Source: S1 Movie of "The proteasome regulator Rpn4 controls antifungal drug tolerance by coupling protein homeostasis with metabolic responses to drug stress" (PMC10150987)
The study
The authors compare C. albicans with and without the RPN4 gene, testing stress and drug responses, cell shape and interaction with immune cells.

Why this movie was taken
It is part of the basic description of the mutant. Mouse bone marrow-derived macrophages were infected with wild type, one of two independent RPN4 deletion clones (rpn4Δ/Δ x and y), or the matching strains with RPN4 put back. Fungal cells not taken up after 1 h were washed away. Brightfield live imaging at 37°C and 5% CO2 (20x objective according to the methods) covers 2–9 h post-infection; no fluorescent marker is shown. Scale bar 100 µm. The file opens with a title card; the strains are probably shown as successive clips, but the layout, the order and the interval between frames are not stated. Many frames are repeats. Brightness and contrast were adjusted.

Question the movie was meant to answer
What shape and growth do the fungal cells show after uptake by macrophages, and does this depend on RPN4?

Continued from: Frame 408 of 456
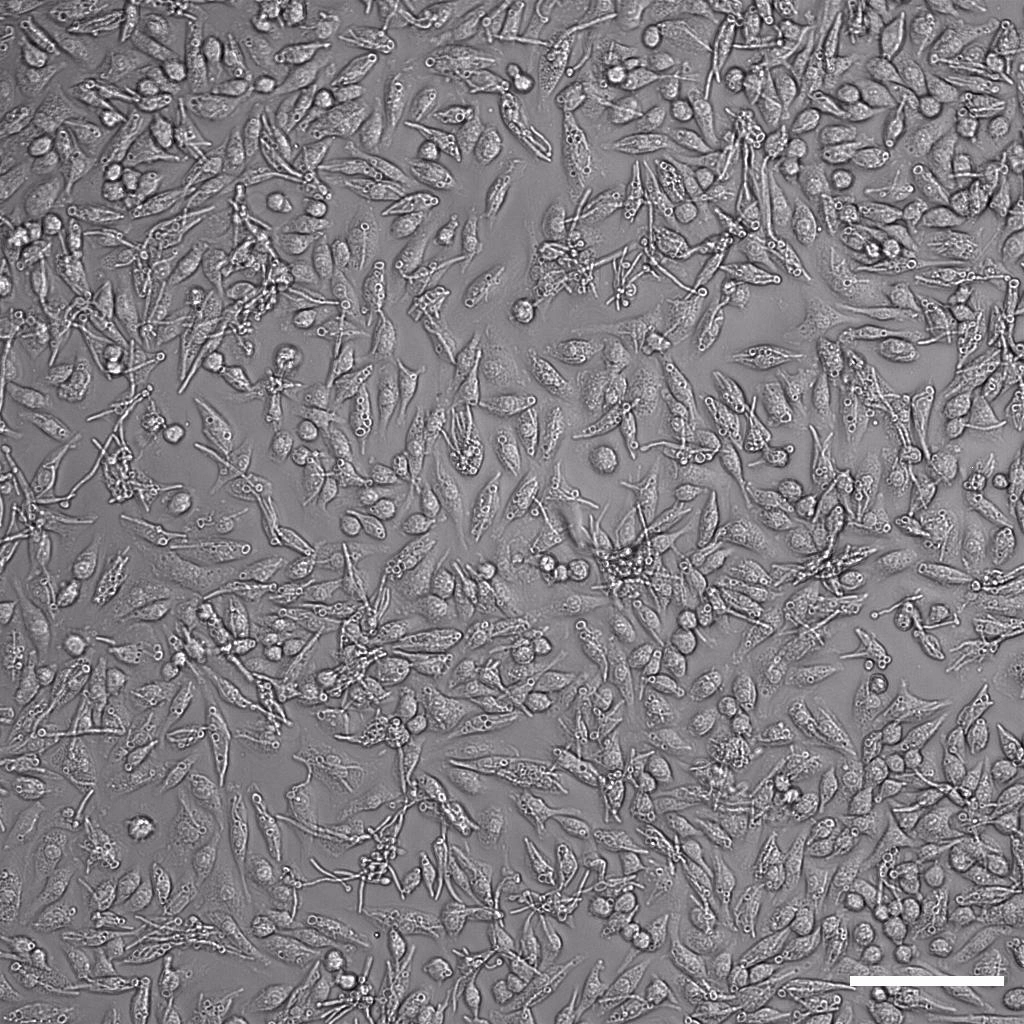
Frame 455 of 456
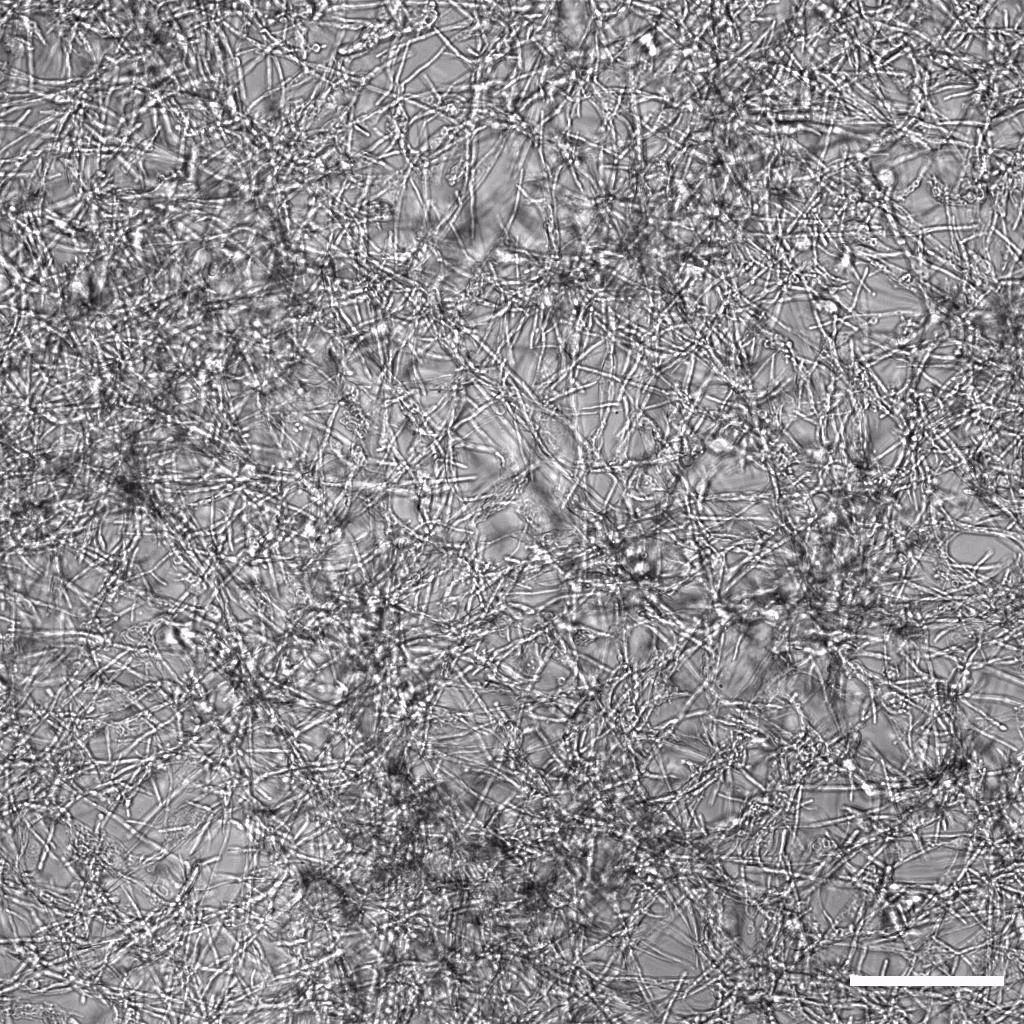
Clone y with RPN4 restored overwhelms the macrophages in the order seen in the other strains: hyphae extend and bridge clusters, the host layer thins, and fungal mass multiplies. Early on, the macrophages turn pale within a single step, but this is mostly a shift of focus: hyphae lose contrast too, and many of the same cells remain recognisable in place for several further images. It is therefore not evidence of sudden membrane failure. Host loss is gradual and staggered, as cells become thin, wrinkled or granular while spaces between the hyphae are still open; death is probable, but its cause is not shown.

Individual tips advance about 13 µm from one distinct image to the next. Short tubes then fill the gaps and cross, probably through branching, and the clusters darken as hyphae stack upward, until only about 1% of the field is empty. Its starting load was also heavier than that of wild type or the deletion clones, so the denser end need not reflect RPN4.

Across all five strains, RPN4 was not needed for hyphae to form or overrun macrophages: both deletion clones did so. Without fungal counts, modest differences remain untested.

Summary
Macrophages engulf *C. albicans* yeast, and the fungus answers by growing hyphae. From other work, warmth, CO2 and phagosomal conditions drive this switch, and tip growth, candidalysin, pyroptosis and glucose loss can kill the host. The movie shows five successive strain clips within 2–9 h post-infection, without a clock. Each clip holds 15 distinct images, which would fit one image every 30 min, so equal positions in the clips probably mean equal times.

Every strain already had filaments at its first view: wild type (frame 61), deletion clones x (148) and y (235), restored x (321) and restored y (408). Tubes then lengthened and bridged clusters while many macrophages persisted; the few tips measured advanced roughly 10–15 µm per image, about 20–30 µm per hour at that spacing. Macrophages next thinned, flattened or became granular, partly before open spaces had filled. Short tubes, probably largely new branches, then multiplied, and hyphae stacked upward into mats or networks (wild type 101–108, x 195, y 281, restored x 368, restored y 455). Basal proteasome activity probably supports this growth without Rpn4, although the movie does not measure it.

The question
After uptake, the fungus grows as long, narrow, mostly straight hyphae that overrun the macrophages, and RPN4 is not visibly required. Both independent deletion clones show this: x carries tubes at 148, a mesh at 165 and an extensive network at 195; y follows the same course from 235 to 281. Wild type (61–108) and the restored strains (321–368, 408–455) do likewise.

The movie argues well against a gross defect in filamentation or outgrowth. Modest differences remain untested because fungal load is not matched. At the end, empty gaps take up about 12% of the field in x but only about 5% in y and 4% in wild type, so the gaps in x are not a consistent effect of losing RPN4. The restored strains end denser (about 1% or less), but their fields also began more heavily covered. Brightfield cannot always place hyphae inside macrophages.

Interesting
1. Macrophages thin out before hyphae cover them, in all five strains (for example y, 251–268; wild type, 81–101). This suggests death from within, soluble damage or starvation rather than mere overgrowth. I am fairly sure of the order but not the cause. Sudden fading in x (168) and restored y (418) is mostly a focus shift and does not show synchronous lysis. Test with propidium iodide imaging, gasdermin D-deficient macrophages, candidalysin mutants and glucose feeding.

2. Short tubes multiply in the gaps around or after host loss. Released nutrients or relief from host attack might promote branching, but ordinary exponential growth could explain it equally well. I have low confidence in a causal link. Test by tracking branch rates with a wall dye, with and without macrophages, blocked lysis or added macrophage lysate.

3. Spindle-shaped macrophages seem to align with internal hyphae, and other hyphae fold within the host outline (148, 408). Host and hypha may push against each other mechanically; in other work macrophages fold hyphae using actin and myosin (PMC8053999). I have moderate confidence, since macrophages also elongate unaided. Test with membrane and actin reporters, and by disrupting actin after uptake.

